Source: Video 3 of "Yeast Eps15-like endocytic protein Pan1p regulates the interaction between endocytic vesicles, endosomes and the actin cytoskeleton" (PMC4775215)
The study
The authors work with living budding yeast (Saccharomyces cerevisiae) and ask what phosphorylation of Pan1p, an Eps15-like endocytic protein targeted by the kinases Ark1 and Prk1, does for endocytic vesicles, endosomes and actin. They use a mutant, pan1-18TA, in which 18 threonines of Pan1p are changed to alanine to prevent phosphorylation there.

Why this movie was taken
It is the basic look at actin cables (bundles of actin filaments) in the two strains, before vesicles are followed in them. Left panel, labelled WT: wild-type cells. Right panel, labelled pan1-18TA: mutant cells. Both express Abp140-3GFP, an actin-binding protein tagged with three GFPs and used to label actin cables; it is shown in greyscale, brighter meaning more signal. Cells were in log-phase growth at 25 °C. Wide-field fluorescence, one frame per second; the printed clock runs from 00:00 to 00:24 (24 s). No scale bar.

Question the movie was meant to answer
How are Abp140-labelled actin structures arranged in wild-type and pan1-18TA cells, and how do they behave over time?

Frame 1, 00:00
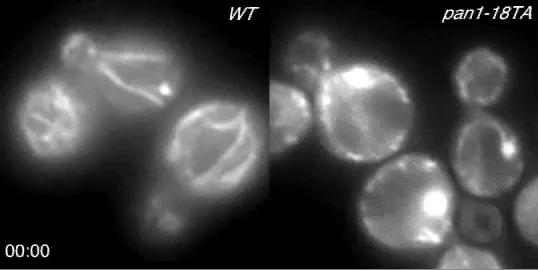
Budding yeast builds two main actin systems: cables, bundles assembled by formins at the bud and bud neck that serve as tracks for myosin V cargo, and cortical patches, branched Arp2/3 networks that drive endocytic vesicles inward. Pan1p sits in the endocytic coat, promotes actin polymerization and also binds filaments directly; in other work Prk1 phosphorylation inhibits both activities and lets the vesicle come off the cable (PMC8628263). The pan1-18TA mutant tests what happens when that off-switch is blocked.

The wild-type cells are polarised: in one budded cell, Abp140-3GFP marks two long cables running from the bud neck deep into the mother, and a larger mother carries several more. A compact bright spot sits at the far end of the first mother, so bright foci are not exclusive to the mutant.

In pan1-18TA, three cells each hold a large, intense Abp140 mass, with smaller spots along the cortex and few clear long cables. One mass adjoins a curved strand running along the mother's cortex toward the neck. In other work the actin clumps of this mutant contain endocytic vesicles, endosomes and aggregated cables (PMC8628263), so these masses are probably vesicles tangled with actin they cannot release, though Abp140 alone shows no membrane. A single frame cannot say whether they are stable or turning over.

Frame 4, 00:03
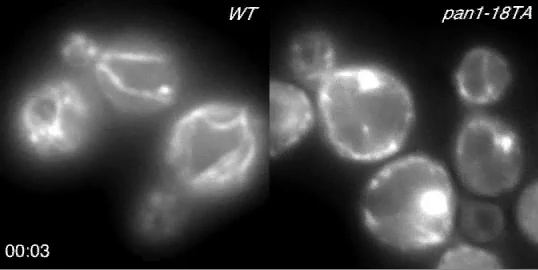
Both strains remodel their fine actin within three seconds, and two of the mutant masses already shift slightly. In the wild-type budded mother, both cables stay attached at the neck, but the lower one changes from nearly straight to bowed, and its far end now meets the bright spot. The large mother's diagonal cable swings toward the cell's edge. In other work, formins feed new filament in at the neck and push cables into the mother at roughly 0.3 to 1 micrometre per second (PMC4480850), while myosin also moves them, so such bending is expected. Some shifts may be cables leaving focus.

In pan1-18TA, thin strands come and go around the masses: one crosses the right-hand bud by 00:03, and a strand spans the gap between the upper mother's mass and its neck. Cable assembly is therefore probably not blocked, and my "few clear long cables" may partly reflect focus and glare. The lower cell's mass holds its place, but the upper mass moves away from the neck by about a tenth of the mother's width, and the right-hand mass moves a little toward its own neck. All three stay compact, which fits persistent clusters, but their filaments could still be turning over inside.

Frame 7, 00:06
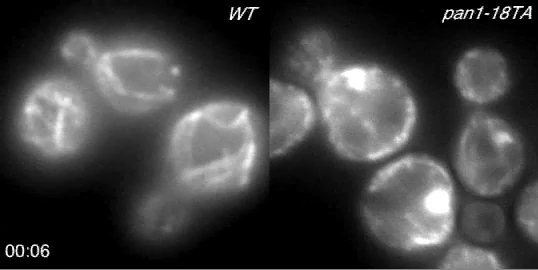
The mutant's actin masses are not all equally fixed. The lower cell's mass barely moves. The upper mother's mass swings back toward the bud neck, mostly by 00:04, just as the strand that spanned the gap to the neck is lost, and this only returns it to where it began. The right-hand mother's mass stretches along the cortex and lunges toward the neck at 00:04, by about a seventh of the mother's length, then retreats by 00:06 looking smaller and dimmer. The masses therefore behave like mobile assemblies that can be nudged both ways, perhaps by cables or myosin, though rotation could contribute and movement in depth could explain the dimming.

Fine strands still come and go in pan1-18TA: the strand across the right-hand bud is gone by 00:05, and a faint diagonal strand appears inside the upper mother.

In wild type, the budded mother keeps both cables at the neck while the bright spot at the lower cable's end fades. A separate spot appears at the cortex beyond it from 00:04, probably an endocytic patch. The neighbouring cell's actin ring gives way to a nearly straight strand, showing how quickly cables rearrange or change focus.

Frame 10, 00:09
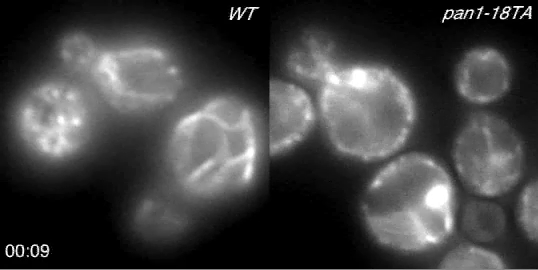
The right-hand pan1-18TA mother's actin mass now travels away from its bud, with a cable running between it and the neck. The mass spreads and dims from 00:07 while moving about a quarter of the mother's length into the cell, and the strand linking it toward the neck is visible at 00:08 and 00:09. For a mother about 5 micrometres long this is roughly 0.4 micrometres per second, within the 0.3 to 1 reported for cable growth from the neck (PMC4480850), so cable flow may be carrying it; tilting out of focus probably adds to the dimming. In the lower cell, a strand sharpens beside the mass and another brightens along the cortex below it, while the mass begins a small shift away from that cortical strand. The upper mother's mass keeps its place, and a second focus stands out nearer the neck from 00:08; whether it split off or entered focus is unclear.

In wild type, the large mother's cables rearrange into a branched-looking mesh, with a curved strand joining upper and lower cables. The neighbouring cell's straight strand gives way to many spots between 00:07 and 00:08. Patches usually last ten seconds or more, so simultaneous assembly is unlikely; a focus shift onto cortical patches is the better explanation.

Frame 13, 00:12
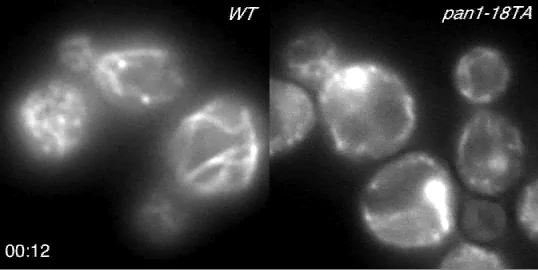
The lower pan1-18TA cell's mass becomes joined to the bright actin strand below it. The gap is bridged by 00:10, and from 00:11 a thick tapering tail runs from mass to cortex. The mass meanwhile creeps away from the tail's cortical end, by a few percent of the cell's width. Actin growing in the tail could push it, but the creep began before the tail formed, so this is weakly supported; filaments nucleated at the mass, a cable captured and bundled there, or a strand tilting into focus could also give the tail. The diagonal strand beside it is gone by 00:10, so its surroundings turn over faster than the mass itself.

The right-hand mother's mass goes a little deeper into the mother, is most diffuse at 00:10 as its strand toward the neck is lost, then stops and is partly compact again by 00:12, still dim. This recovery favours movement in depth over disassembly for its dimming. In the upper mother, the second focus is no longer distinct, and whether it merged is unclear.

In wild type, the budded mother's lower cable disappears by 00:11 as two compact spots appear, one near the neck and one at the cortex. The large mother loses its joining strand but keeps its lower cables.

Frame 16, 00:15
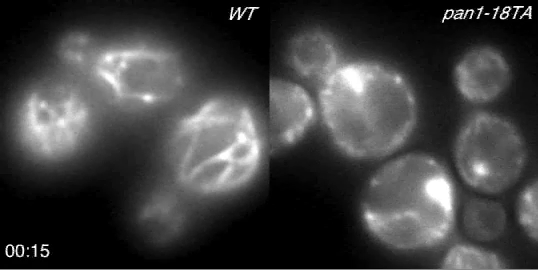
The right-hand pan1-18TA mother's actin mass changes course and recovers its brightness. It stays put and diffuse until 00:13, then moves about a quarter of the cell's width sideways, slightly farther from the bud, and is compact and bright by 00:15. Its earlier fading was therefore more probably movement in depth than loss of actin. A curved strand along that mother's cortex fades as the mass moves, and a strand crosses the attached bud at 00:13 and 00:14; cable flow or myosin could be towing the mass, but no attachment is resolved.

The lower mutant cell's mass creeps slightly farther from the tail's cortical end while the tail shortens and broadens into a wedge, so the tail is less stable than the mass. A bowed strand sharpens across the cell below. The upper mass narrows, and a strand reaching through the neck at 00:13 is gone by 00:15.

In wild type, the large mother's cables form a loop beside the cortex, and the budded mother again shows a strand from the neck, ending at the cortical spot. The neighbour's spots give way to a strand mesh by 00:14, supporting a focus shift.

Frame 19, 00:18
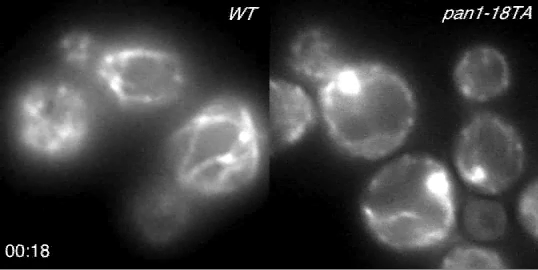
The pan1-18TA actin masses keep changing shape without dispersing, while strands attached to them come and go within a second or two. In the lower cell, the wedge-shaped tail draws out into a thin strand along the cortex by 00:16, then dims, leaving a rounder mass in nearly the same place. The tail was therefore probably a transient cable or bundle contacting the mass. The upper mass broadens, then rounds up near the neck by 00:18. In the right-hand mother, a long strand runs up from near the mass at 00:16; the mass blurs at 00:17, then is bright and lobed against the cortex at 00:18. The lobes suggest several units packed together, perhaps clustered vesicles.

In wild type, the budded mother's cortical spot, seen since 00:11, fades by 00:18. That is about half the mean lifetime of a patch labelled with Abp1 (13.5 s in PMC8628263), so it may be a patch that Abp140 or the focal plane caught for only part of its life. The large mother's cable loop opens, leaving one spot on the lower cable and another at the cortex. The neighbour's mesh again gives way to spots, probably another focus shift.

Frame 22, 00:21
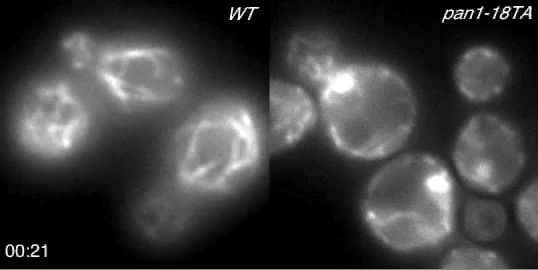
The pan1-18TA cells keep their actin masses while the cables around them turn over. The lower cell's mass, now followed for 21 s, outlasts the usual actin phase of a single endocytic patch (about 13.5 s for Abp1 in PMC8628263), which fits actin that is not being shed, though filaments inside could still exchange. Its cortical tail thickens at 00:19, then softens again. The upper mass broadens at 00:19, then shifts toward the neck and shrinks slightly as strands become clear in the bud and neck. Cables may be drawing it budward, but no link is resolved. The right-hand mass moves inward and dims by 00:21, after a strand above it forks at 00:19 and is reduced to a single branch at 00:20; movement in depth again seems likelier than disassembly.

In wild type, the large mother loses the spot on its lower cable by 00:21 while the cables persist. The budded mother's cables sharpen from the neck, joined by an inner strand, and no comparable large mass forms.

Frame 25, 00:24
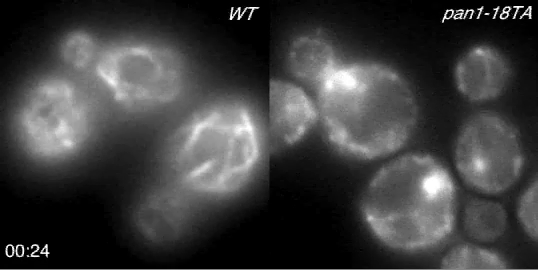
The pan1-18TA masses all persist to the end of the movie, and none is firmly anchored. The lower cell's mass rounds up and eases slightly inward, leaving a gap from the cortex, while its cortical tail dims. The bowed strand below breaks up by 00:22, again turning over faster than the mass. The upper mass slips slightly back from the neck and is compact at 00:22, then spreads toward the neck and becomes lobed as strands in the bud and neck fade; loosening of packed units, rotation or defocus could all explain this. The right-hand mass sharpens by 00:23, supporting movement in depth at 00:21, and a strand again crosses its bud. A separate cortical spot flares in that mother at 00:23 and fades by 00:24, probably a patch or a cable end passing through focus. Mutant signal has fallen by about a seventh since the start, so some of the late dimming may be bleaching.

In wild type, the budded mother's lower cable fades by 00:24, while the large mother keeps its cables and one strand is left as a short, isolated rod.

Over 24 s, both strains remodel cables, but only these mutant cells hold large, long-lived actin masses. Whether those contain vesicles needs a membrane or cargo marker.

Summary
Formins assemble actin cables that guide transport between mother and bud, while Arp2/3 builds the actin patches that drive endocytosis. Pan1p promotes patch assembly and binds filaments; in other work Prk1 phosphorylation inhibits both, releasing vesicles from actin (PMC8628263). In wild type, cables run from the bud neck into the mother at 00:00, then bend, rearrange and fade over seconds. Small bright spots come and go, one at the cortex lasting from about 00:11 to 00:18. In pan1-18TA, three cells each hold a large Abp140-3GFP mass throughout. The lower cell's mass creeps almost a fifth of the cell's width in 24 s, mostly from 00:07 to 00:15, gaining a thick tail to the cortex at 00:12 that later thins and dims. The upper mass swings away from the neck and back by 00:06, then moves toward the neck from 00:14 to 00:21 and is lobed by 00:24. The right-hand mass lunges toward the neck at 00:04, travels nearly half the mother's length away from it by 00:10, dimming on the way, then crosses sideways and is bright again by 00:15. Thin cables keep appearing and disappearing around all three. The masses are probably vesicles held together with actin they cannot release, but this label does not show membrane.

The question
The movie answers this partly. Wild-type actin is arranged mainly as long cables, often reaching the neck, with small transient spots (00:00, 00:06, 00:12). These pan1-18TA cells concentrate actin in one large mass each, with cortical spots and fewer, thinner visible cables (00:00, 00:18). Both strains remodel cables within seconds, so the mutant still appears to make them. The mutant masses persist, change shape and move, slowly in the lower cell and by jumps in the other two (00:04, 00:10, 00:15, 00:21), and strands repeatedly touch them (00:03, 00:09, 00:12). Other work agrees that cables are less polarized in this mutant, that about 59% of cells hold actin aggregates, and that the clumps contain endocytic vesicles and endosomes (PMC8628263). This movie alone cannot show whether cables are truly reduced, because focus, glare and display scaling matter and few cells are shown, nor whether the masses contain vesicles or move along cables.

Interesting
1. Two mutant masses move in opposite senses, one toward the neck and one away from its bud. The second moves with a strand reaching toward the neck, at a rate (about 0.4 micrometres per second if the mother is 5 micrometres long) that cable growth could supply (0.3 to 1 in PMC4480850). Myosin V could pull the other budward, or the masses could drift. Movement is fairly sure, mechanism is not. Track masses in 3D with and without latrunculin A, and in *myo2* or formin mutants.

2. Strands join the lower mass at 00:12 and then fade while it persists, and the mass creeps away from the tail's cortical end. Masses may capture cables or nucleate filaments themselves; the tail might push, but the creep began before it formed. The contact is clear in projection, but overlap in depth is possible. Image Abp140 with Abp1 or Arp2/3 markers, and inhibit Arp2/3 or formins separately.

3. Mutant cables look thin where large masses exist, and no mass lies in the two clear buds. Masses may draw actin or Abp140 away from cables, and may be kept in mothers. Both ideas are weakly supported. Compare cable number with mass size using phalloidin and z-stacks, and follow masses through division.

